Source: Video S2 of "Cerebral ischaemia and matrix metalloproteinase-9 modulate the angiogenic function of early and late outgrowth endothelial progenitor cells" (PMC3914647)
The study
The authors culture endothelial progenitor cells from spleens of wild-type and MMP-9 knockout mice, after permanent middle cerebral artery occlusion (a stroke model) or sham surgery. They test whether ischaemia and MMP-9 affect the cells' behaviour in a Matrigel assay, a standard in vitro test of vessel formation.

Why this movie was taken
It is one of four films covering the combinations of genotype (wild-type or MMP-9 knockout) and surgery (sham control or ischaemic). This one shows wild-type late outgrowth endothelial cells (OECs) from mice killed 24 h after ischaemia, seeded on Matrigel. Single greyscale panel with no fluorescent marker described; 100× magnification, scale bar 0.1 mm. Methods: imaging began 1 h after seeding, then every 30 min up to 24 h. No clock is printed, and the file's 54 frames do not exactly match that schedule, so the time per frame is uncertain.

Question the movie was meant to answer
How do the shape, movement, contacts and arrangement of these cells on Matrigel change over about a day, and does the pattern or pace of change vary during the recording?

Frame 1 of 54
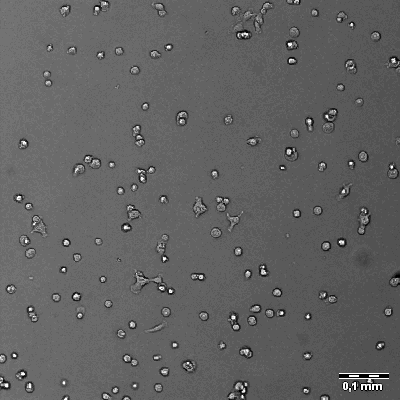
Outgrowth endothelial cells from a wild-type mouse spleen, taken 24 h after a stroke, are just starting to engage Matrigel, a basement-membrane gel rich in laminin and collagen IV. In other endothelial cultures, cells grip such a gel through integrins, extend actin-driven protrusions, pull on the matrix and find neighbours partly along the strained gel. They then join through cadherin junctions into cords that outline a network. MMP-9, which these cells can make, cleaves basement-membrane components and can free bound growth factors, so it could ease migration and remodelling. This film provides the ischaemic, MMP-9-competent case to compare with knockout and sham cells.

The population is still mostly at the attachment stage, as expected about 1 h after seeding. Most cells are round, roughly 10–20 µm across, and scattered singly or in pairs and small clumps, which may simply have settled together. A minority have already polarised: one cell near the middle has three pointed processes, another is a thin spindle, and a spread cell to the lower left reaches a neighbour through a narrow bridge. This uneven start probably reflects differences in adhesion, maturity or viability, since some small, highly refractile cells may be unhealthy. No network exists yet, and the wide gaps mean cells must migrate or extend far to build one.

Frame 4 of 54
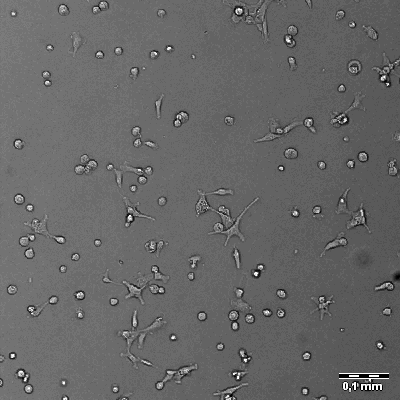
The cells are moving from attachment to active spreading, and the first multicellular cords are assembling locally. The three-pointed cell near the middle stays roughly in place while its span more than doubles to over 0.1 mm, so it is reaching out more than travelling. Actin-driven protrusion against integrin anchorage probably powers this. The small clump beside it spreads to meet it, and the neighbouring triangular cell then joins through a thin process. Below, the lone spindle first contacts a round cell, then becomes part of a branched chain of several cells.

Joining is thus stepwise and mostly between near neighbours, perhaps guided by strained gel or soluble cues, though chance meetings could suffice. Contact is not required for polarising, because isolated spindles also appear toward the upper left. Many cells remain round and the clusters are still separate. Whether the touching cells have built stable cadherin junctions, or need MMP-9 to extend, cannot be judged here.

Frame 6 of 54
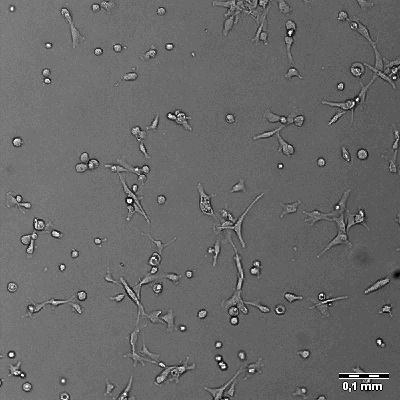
The cells are now linking neighbouring clusters into longer cords, so assembly is moving from local joining to bridging. Below the three-pointed cell, a lone spindle lengthens while a cell from the clump beneath stretches up toward it. The two then meet nearly end to end, and the spindle's fine upper process reaches close to the central group. This mutual approach fits guidance by strained gel or a soluble cue, though two cells sharing an axis by chance could look the same. At lower left, a spread cell extends down to the branched chain first, and the joined cord then thins and straightens, probably under actomyosin tension.

Contacts are still reversible: the spindle attached to the triangular cell lets go and shortens into a small separate cell. Early links therefore seem exploratory, perhaps before junctions mature. Recruitment also continues, as separate cells toward the right become one branched group, but many round cells remain and the network is still open.

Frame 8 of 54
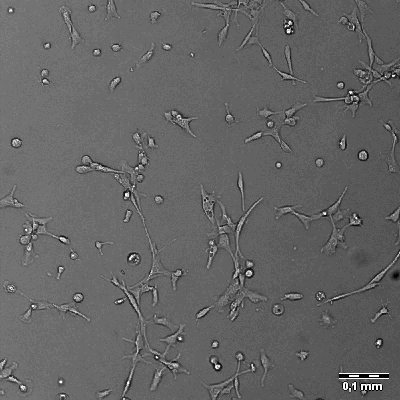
The cells have moved from bridging neighbours to joining whole clusters, and they reshape themselves to do it. The upper-left cluster sends a thin process down to a small star-shaped cell, which also makes contact with the branched chain below. By this frame they form one nearly continuous cord, over 0.4 mm long. The small cell probably acts as a relay, so neither cluster has to cross the whole gap.

The central three-pointed cell first withdraws its side arm from the clump, then extends its lower process into the column beneath. Giving up one arm while another lengthens suggests that protrusion and contractility are being redistributed along a single axis, though contact or gel strain could equally set that axis.

Contacts are still being traded: toward the right, two spindles join end to end while a flat cell that one had overlapped is left behind. Recruitment continues, with a formerly round cell now putting out a process, but other round cells stay inactive and large gaps remain.

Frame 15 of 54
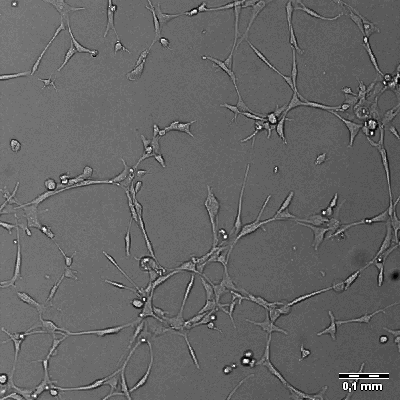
The cells have crossed from separate cords to a connected polygonal network, the usual outcome when endothelial cells organise on Matrigel. Closure comes early in this interval: a cell at the foot of the central column lengthens toward the lower cluster, then another reaches the side cell of the left cord, enclosing a ring. At about the same time, the column links to the long spindle on the right; the right-hand branched group follows, outlining a much larger mesh.

Later steps are more about remodelling. The angular ring rounds up, its borders thicken, a small second loop forms beside it, and one spindle spans its opening. Contractile tension balanced across shared junctions, plus cells sliding along existing cords, probably drives this, though neither force nor junctions are visible.

Far fewer round cells remain. Some have probably spread and been recruited, since elongated cells now occupy formerly sparse areas, but loss or departure could contribute. Free-ended sprouts and unclosed gaps show that assembly is still incomplete.

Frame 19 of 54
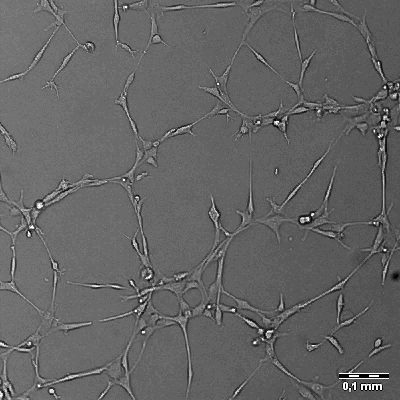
The cells are closing large gaps while shrinking small meshes. Two long-range links form almost together: a descending spindle reaches the upper-left cluster just as that cluster's side arm joins the upper-right network. The formerly compact, isolated cell in the right-hand gap then elongates, lines up with a sprout from the cord below and extends toward the upper-right cluster, making a near-complete bridge. Its alignment fits guidance by strained gel or a soluble cue, but neither is visible.

This cell, and the round cells on the left cord that flatten along it as it thickens, strengthen the case for recruitment over loss, at least for some round cells.

Near the centre, the ring contracts and its crossing spindle shortens and broadens into a wall between two smaller loops. Actomyosin tension, with cells sliding along the borders, probably drives this. Tension may also cost links: the horizontal cord at lower left thins to an apparent break. The network is therefore becoming more connected overall while local contacts remain reversible.

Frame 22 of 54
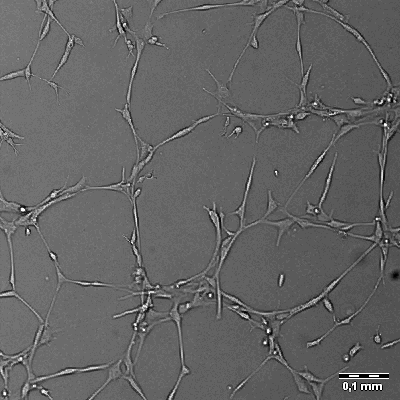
The cells are now swapping links as much as adding them, so the network is remodelling. At lower left, the thinned horizontal cord separates and its ends draw back, confirming the earlier apparent break. Just above it, a free-ended spindle reaches the left cord and pulls the contact into a three-way junction, so a new partition replaces the lost one. Such kinking suggests tension across the junction, though force is not visible.

The near-complete bridge on the right closes from its upper end: a cell at the edge of the upper-right cluster joins it, and the bridging cell's body then shifts upward, leaving a fine process toward the lower cord. Farther down, separate cells join into an arc hanging from the right column.

Cells can also leave. In the large central mesh, a short sprout lets go of the lower cord and moves about 0.05 mm into the gap as a free, rod-shaped cell, heading toward a sprout that hangs from the opposite cord. Near the centre, the two small loops shrink and largely fill with cells, probably through contraction and crowding. Above, a spindle crossing a mesh lets go and shortens against its cord, merging two spaces. Smaller or weakly held partitions thus disappear while larger meshes persist.

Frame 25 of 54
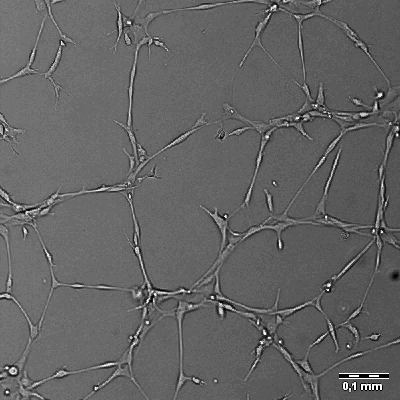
The cells are consolidating the network by passing a cell between cords and fusing parallel strands, while still exchanging links. The clearest transfer is in the large central mesh: the cell that had left the lower cord rounds up, keeps crossing, and meets the tip of the sprout hanging from the cord above. It advances about 0.07 mm over the interval. It was already covering about 0.02 mm per frame before any visible contact and goes only a little faster afterwards, so it was probably crawling, or following strained gel, before shortening of the shared process could help. This is movement from one cord toward another, not recruitment of a cell that had never joined.

Just above, the tall free-ended spindle meets a process from the upper-right cord, then shifts its body upward, leaving only a fine lower tether. This repeats the earlier bridge's behaviour: gaining one contact weakens another. In the upper mesh, a supporting strand thins to a barely visible thread.

In the central column, adjacent strands zip into one cord, consistent with adhesion and contractility, while its free tail shortens and thickens into a stubby cell hanging below the junction. At lower right, a sprout and a separate cell join into a long new cord, so assembly continues alongside pruning.

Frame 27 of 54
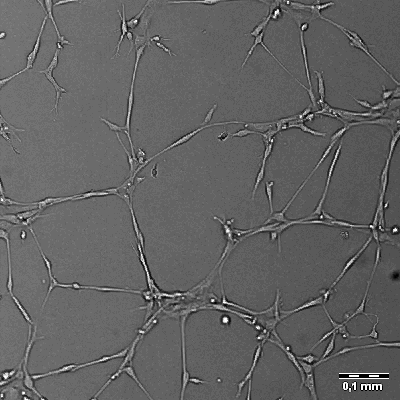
The cells are now losing old links at least as fast as they make new ones, while the central hub compacts. The strand descending from the upper-right cord lets go of the central node and then shortens, merging two meshes; its partner there contracts into a compact, refractile cell. At lower left another shared border thins and breaks, and the outer cord's kink straightens, which fits tension once held across that junction. In the upper mesh, the faint supporting thread disappears as its flat cell is drawn into a straightening cord.

At the hub, the small loops fill into a flattened, sheet-like cell mass, probably through contraction and crowding. Just below, an attached elongated cell rounds up into a bright sphere; division, detachment or death could each explain this.

Assembly continues more locally: a fine process completes a link in the upper-right mesh, and a stray cell at lower right joins its neighbours through thin processes, forming a small loop.

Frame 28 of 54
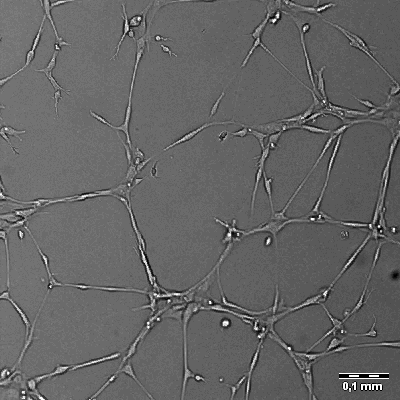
The cells are still trading links, and three strands let go over a single frame interval. The long arch between the left-central node and the upper-right cord thins to an apparent break: its spindle now ends in a taper facing a short process from the node. At lower left, a thick side cord separates from the column leaving a blunt, straight end, and at lower right the recently formed small loop opens. Contraction outpacing weak adhesion probably explains these losses. In the large central mesh, the cell that had crossed to the upper cord also comes away and stands free again as a compact body, so its transfer was not permanent.

Free-ended cells make new links meanwhile. The tethered spindle in the right-central area meets the sprout hanging from the cord above, bridging two cords, and a neighbouring sprout closes a small loop. At left, a free process reaches the outer cord and partitions that space again. The short spindle on the arch moves off toward a sprout above, joined only by a faint thread, so a cell can leave one cord to explore another.

The bright sphere below the hub is unchanged, leaving its fate open.

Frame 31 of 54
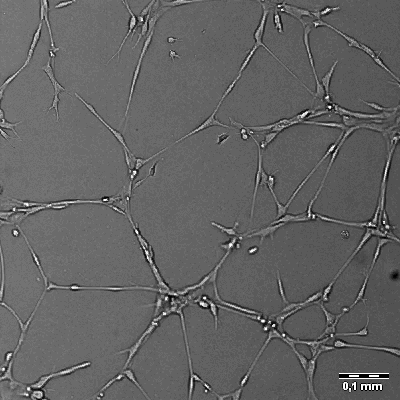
The cells are swapping supports again, and some lost links prove recoverable. The short spindle between the arch and the sprout above joins both ends, completing a cord that pulls the arch up into a sharp three-way junction. The arch's tapered end then regains the left-central node, so the apparent break was temporary. Meanwhile the upper-left column thins to a free taper at its old junction, while the cell of its side branch lengthens toward the upper-left group. Loss of that pull probably let the cell realign, though active protrusion may have come first.

Below the hub, the bright sphere elongates against the cord within one frame. That argues against death, but the second rounded cell later beside it leaves division possible.

Tension still prunes: the blunt lower-left cord shortens by roughly 0.06 mm. In the large central mesh, the fine process hanging from the upper cord withdraws within one frame and only partly regrows, while the compact cell released there moves about 0.04 mm through open space toward the neighbouring node, showing that an unattached cell can still travel. Elsewhere, cells at lower right close a small rounded loop, and a chain bridges two lower strands.

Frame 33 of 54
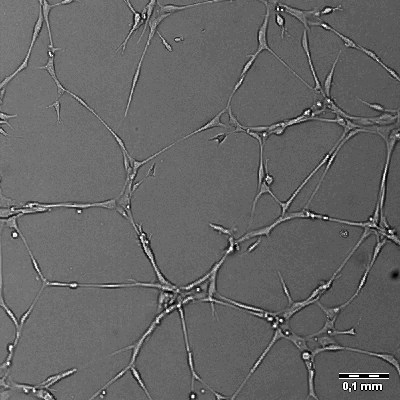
The cells are now both mending gaps and finding new routes: the arch's fine process and a lower cord each part or thin beyond visibility, then are continuous again within a frame or two. Persistent polarity, or matrix already aligned along the gap, may guide reattachment. The break at the upper-left column is not repaired but bypassed. The cell that had left it reaches the group at the far upper left, so a new straight cord ties that group to the left-central junction, while the column stays free-ended. Losing one partner thus frees a cell to find another.

At lower right, two rounded cells appear side by side while the cord below thins; one rounded cell then remains as an elongated cell reoccupies that cord. Division with one daughter respreading fits, but temporary rounding of two existing cells would look similar. The rounded cells by the hub also disappear as the borders of a small loop there fill out, so they probably respread.

Recruitment persists: a stray cell near the cluster at the column's top becomes a spindle touching its cord. At the arch's three-way junction, a short process joins and closes a tiny loop, while the lower-left blunt cord keeps shortening.

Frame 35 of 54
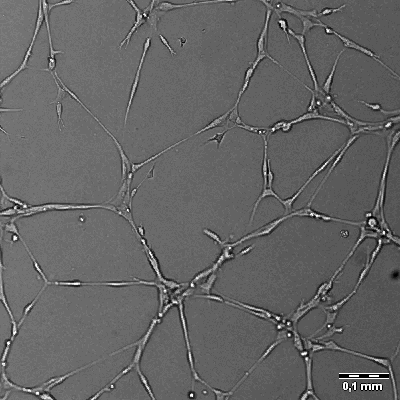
The cells are still balancing repair against loss, and a retracting cord proves able to reverse. At lower left, the blunt cord that had been shortening sends out a fine process, while a sprout from the opposite cord extends toward it. By now they form a continuous link roughly 0.2 mm long, so retraction had not ended the cells' ability to protrude. Their facing approach fits guidance by strained gel, though neither cue nor force is visible.

In the upper right, a sprout reaches the cord above and partitions a mesh, while a compact cell beside the cluster elongates onto a neighbouring cord.

Elsewhere, the long free-ended spindle below the upper-left cluster loses its upper attachment as its lower tip advances slightly, probably because a weak rear contact yields. A lower-right sprout collapses almost completely. The tiny arch-junction loop largely fills with cell material.

The lower-right rounded cell appears to respread, and another rounds up at the right-hand node; division remains unproven.

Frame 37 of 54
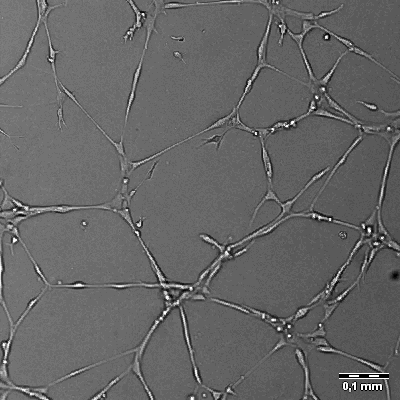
The cells are again regaining one large partition while losing contacts elsewhere. The long spindle below the upper-left cluster, free at its top earlier, regains that attachment as a process from the cluster meets it within one frame. By the next frame its fine lower tip appears to reach the left-central junction, whose upper end is drawn to a point toward it. The resulting link, about 0.25 mm long, divides the large upper mesh, so losing its rear contact did not commit this cell to leaving.

In the right-central mesh, one of two neighbouring strands lets go of the upper cord and shortens toward its base; contraction against a weak contact probably explains this. At lower right the small loop shrinks and its descending cord pulls away, leaving a blunt-ended cell.

Spreading also reverses: the stray spindle near the upper-left cluster becomes compact with a short tail. The rounded cell at the right-hand node gives way to several bright, compact bodies, which do not settle whether it divided, respread or is dying.

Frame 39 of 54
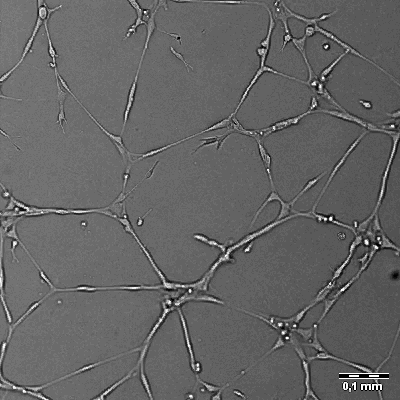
The cells are quickly repairing a major strand while tightening others. The thick cord between the central hub and the lower-right cluster snaps beside the hub within one frame. By the next, a hub cell has extended into the gap, while the severed side has drawn its bulk toward the cluster, leaving a fine process that nearly or just meets it. Contraction against a weak contact probably caused the break; the response shows protrusion remains fast late in assembly.

The descending cord described as pulling away below that cluster rejoins it, so that loss was reversible too. Above the hub, two parallel strands zip into one, and a nearby side sprout collapses to a compact body, consistent with adhesion and contractility thickening favoured routes.

Near the upper-left cluster, the compact stray respreads into a spindle and its neighbour gains a thin link to the cord. Conversely, the tailed stray at right rounds up. Several cord cells also swell or round; no division is resolved.

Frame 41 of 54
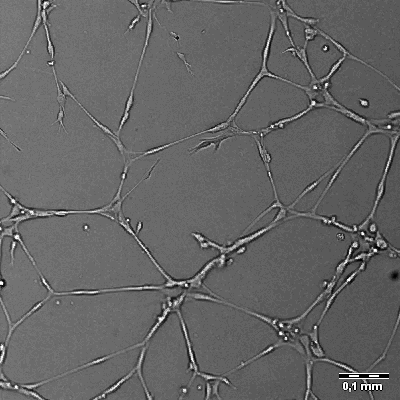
The cells are turning a fragile repair into a reinforced connection. The process that had barely spanned the gap from the central hub to the lower-right cluster is continuous one frame later, then thickens, and a second fine process from the hub's upper cord joins it at a fork. More cell material moving along the link could explain the thickening, and shared support probably makes another break less likely.

In the right-central mesh, the strand that had lost its upper contact extends again and meets its neighbour partway up, so it is reconnected by a different route. Below the lower-right cluster, a cell shifts its body outward along a thin thread, filling out that link, and a stray at the lower edge appears to join the group beside it.

Tightening continues: two strands merge beside the upper-right node, and two rounded cells on the nearby cord flatten into it. By contrast, spread cells at the right-hand node become rounder, with division or death unresolved.

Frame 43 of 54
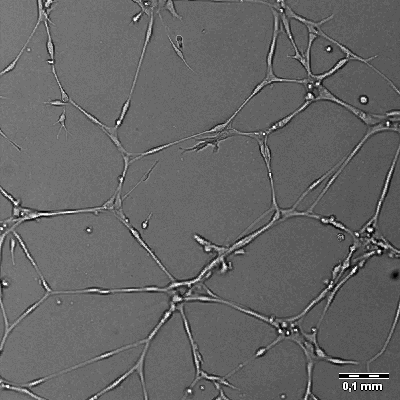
The cells are holding their main routes while shedding weaker side branches. The repaired cord from the central hub to the lower-right cluster stays continuous and thickens, and the fine process that joined it at a fork broadens into a second root at the hub, supporting the idea of reinforcement.

Along the upper-left column, a branched cell hanging by a thread lets go, and the cord's bend becomes smoother as another cell there points a process outward. A small cell beside the left-central cord also detaches and becomes compact with a tail. Contraction against weak contacts probably explains both, though active departure is possible. Below the lower-right cluster, an outward cord withdraws to a free taper, while another link thins as its spindle bunches up.

Unattached cells can still polarise: the stray below the upper cluster lengthens into a spindle. At the right-hand node, the larger rounded cells give way to flatter, elongated ones, making respreading likelier than death for some.

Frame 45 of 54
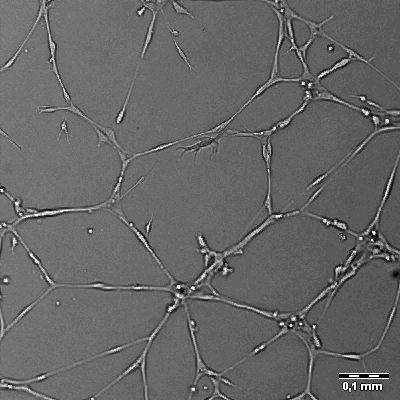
Two cells have probably divided and returned to spreading, the best evidence of proliferation so far. In the upper-right mesh, an isolated round cell gives way to two bright bodies within one frame, then to two elongated cells reaching toward the nearby cord. Below the lower-right cluster, a spindle on the thin link likewise becomes two rounded bodies, then a lengthening pair aligned along it. The link fades during rounding and is visible again afterwards, as if cells loosen anchorage to divide and then resume their place. Without visible chromosomes, division remains an inference.

The cells keep exchanging contacts. The spindle closing the upper mesh rounds up, then re-elongates with its lower end free of the left-central junction, so that partition is lost again. One of the parallel right-central strands also drops its lower attachment. Conversely, the outward cord that had withdrawn below the lower-right cluster regains the right-hand cord within one frame, and the small tailed stray spreads toward the diagonal cord, while the main routes persist.

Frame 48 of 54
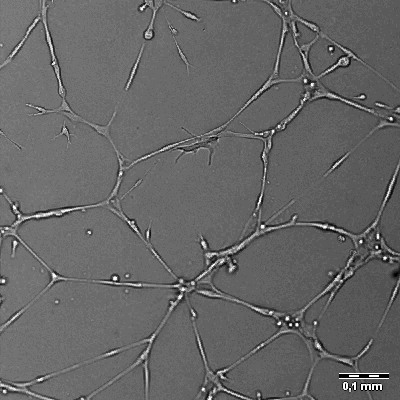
The cells are letting individual partitions fail while the surviving cords reshape under the changed load. In the right-central mesh, the strand reaching the cord below parts within one frame; its stump then shortens to a knob over the next two, and the once-kinked cord relaxes into a smooth arch. This supports the idea that the strand had been pulling on it. The neighbouring spindle now lines up with a fine process from that cord, a possible replacement link. On the arch, formerly rounded cells flatten.

The upper-mesh spindle keeps withdrawing, its lower tip rising by about 0.06 mm, while the left-central junction cell sends a process up toward it, so protrusion again answers a lost contact.

Below the lower-right cluster, the presumed daughter pair elongates into a continuous, thicker cord, consistent with division reinforcing a link. Two cells round up in the upper meshes, fates unknown, and the outer cord at lower right thins to an apparent break.

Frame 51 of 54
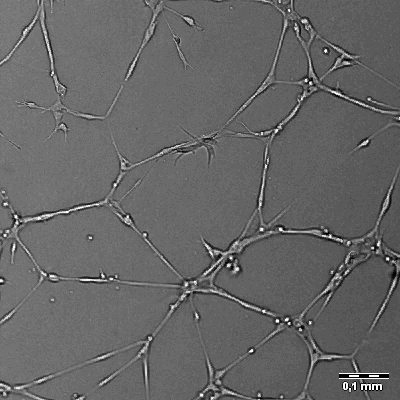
The cells restore one lost partition while another fails. In the upper mesh, the withdrawing spindle and the process rising from the left-central junction meet within one frame. The join then persists, and the rounded cell above flattens into the cord. The junction is drawn up by about 0.03 mm into a sharp bend while its lower strand thins to a thread, suggesting that the regained link bears tension and weakens an older one.

In the right-central mesh, the possible replacement link does not form: the spindle pulls back toward its upper cord and becomes compact with a short tail, so alignment alone does not ensure contact.

Below the lower-right cluster, the link rebuilt by the presumed daughter cells stays continuous, but a single compact body gathers on it within one frame and remains, so how far division strengthened it is now unclear. Nearby, two strands zip into one. The outer cord's blunt stub collapses, then a faint process reaches toward the opposite end, nearly bridging that gap. In the upper-right mesh, the round cell gives way to elongated, branched material, through respreading or division. The main routes persist, so late turnover falls mostly on single-cell links.

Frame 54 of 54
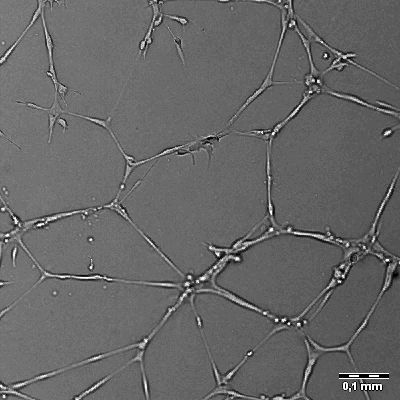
The cells end the recording still trading links. The upper-mesh link, described as persisting, parts after one more frame; its spindle shortens toward the upper cluster, leaving at most a faint thread. The left-central bend then opens and its thinned lower strand thickens, supporting the idea that the two shared tension. Just below, that column breaks and is rejoined within two frames, while a fine parallel strand keeps the route intact.

At lower right, the outer cord bridges its gap within one frame. The strand below the junction lets go as this happens, then regains faint contact, while the link to the lower-right cluster thins. Compact bodies gather at the hub, with rounding, division or death unresolved.

Over the film, spreading and joining build a network by about frame 15; later, larger meshes survive through continual breakage and repair. Without the other three films, neither ischaemia nor MMP-9 can be credited.

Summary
Outgrowth endothelial cells use Matrigel as an adhesive substrate, probably gripping it through integrins, extending by actin protrusion and pulling by actomyosin contraction. At frame 1, about 1 h after seeding, most were round and scattered. By frames 4–8 they had spread into spindles and branched cells, mainly staying near their starting places and reaching for neighbours, then linking clusters into cords. The first rings closed around frames 10–11, and most cells were joined by frame 15, roughly 8 h after seeding if frames are 30 min apart, though that interval is uncertain.

From about frame 19, small loops contracted and filled with cells, and parallel strands fused. One cell left its cord, crossed a mesh to the opposite cord, then came away again (frames 20–28). Between frames 22 and 54, single-cell links repeatedly broke and re-formed, while many main routes persisted, often after repair. By frame 54 the small central loops had condensed into a compact hub and both right-central strands were gone, leaving fewer, larger meshes joined by straight cords. Compact bodies clustered at the nodes, their fate unresolved.

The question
The movie answers this clearly. Cells go from round and separate (frame 1), to elongated with local contacts (4–8), to a connected network (15–19). The largest connected piece grew from about 14% of the cell-covered area at frame 6 to about 50% at frame 10 and over 80% at frame 15. Enclosed meshes numbered roughly 6–10 at frame 15, held at about 7–12 until frame 43, then fell to 5–7 by frames 47–54, so net coarsening is late. Movement is mainly extension, retraction and sliding along cords; solitary travel is rare.

The pace varies. Change in layout between frames was greatest up to about frame 20 and fell by about 40% by frame 31, then stayed steady, yet individual links still break or mend within one frame at the end. Link losses are prominent at frames 27–28 and repairs or rerouting at 31–41. In the companion films, the wild-type sham field joined up later, the knockout sham field stayed less connected, and the knockout ischaemic field remained mostly separate cells and short chains. With one field each, these differences cannot be credited to ischaemia or MMP-9 without replicates.

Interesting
1. Cords appear to share tension. When a strand failed, a kinked cord relaxed (frame 48); a regained link bent the left-central junction and its lower strand thinned (51), then both reversed when it parted (54). Load may select which links survive. Moderately confident; test with laser cutting, traction microscopy and myosin inhibition.

2. Broken links often heal along the same path. The hub cord snapped, was bridged and thickened (frames 39–41). Unseen residual threads or reshaped matrix may guide repair; in other endothelial cultures on Matrigel, cell traction deforms the gel lastingly (PMC6327038). Confident of the repair, unsure of the cause; test with fluorescent laminin, membrane labels and MMP-9 inhibition.

3. Cells may divide within a link and then rebuild it. A spindle became two rounded bodies (frame 45), then an elongated pair restoring a continuous cord (48), but a compact body sat on that link from frame 49 and its inner part thinned by 54. Proliferation may offset lost links only briefly. Low to moderate confidence; test with a fluorescent histone, a death reporter and blocked proliferation, which would also identify the late compact bodies.

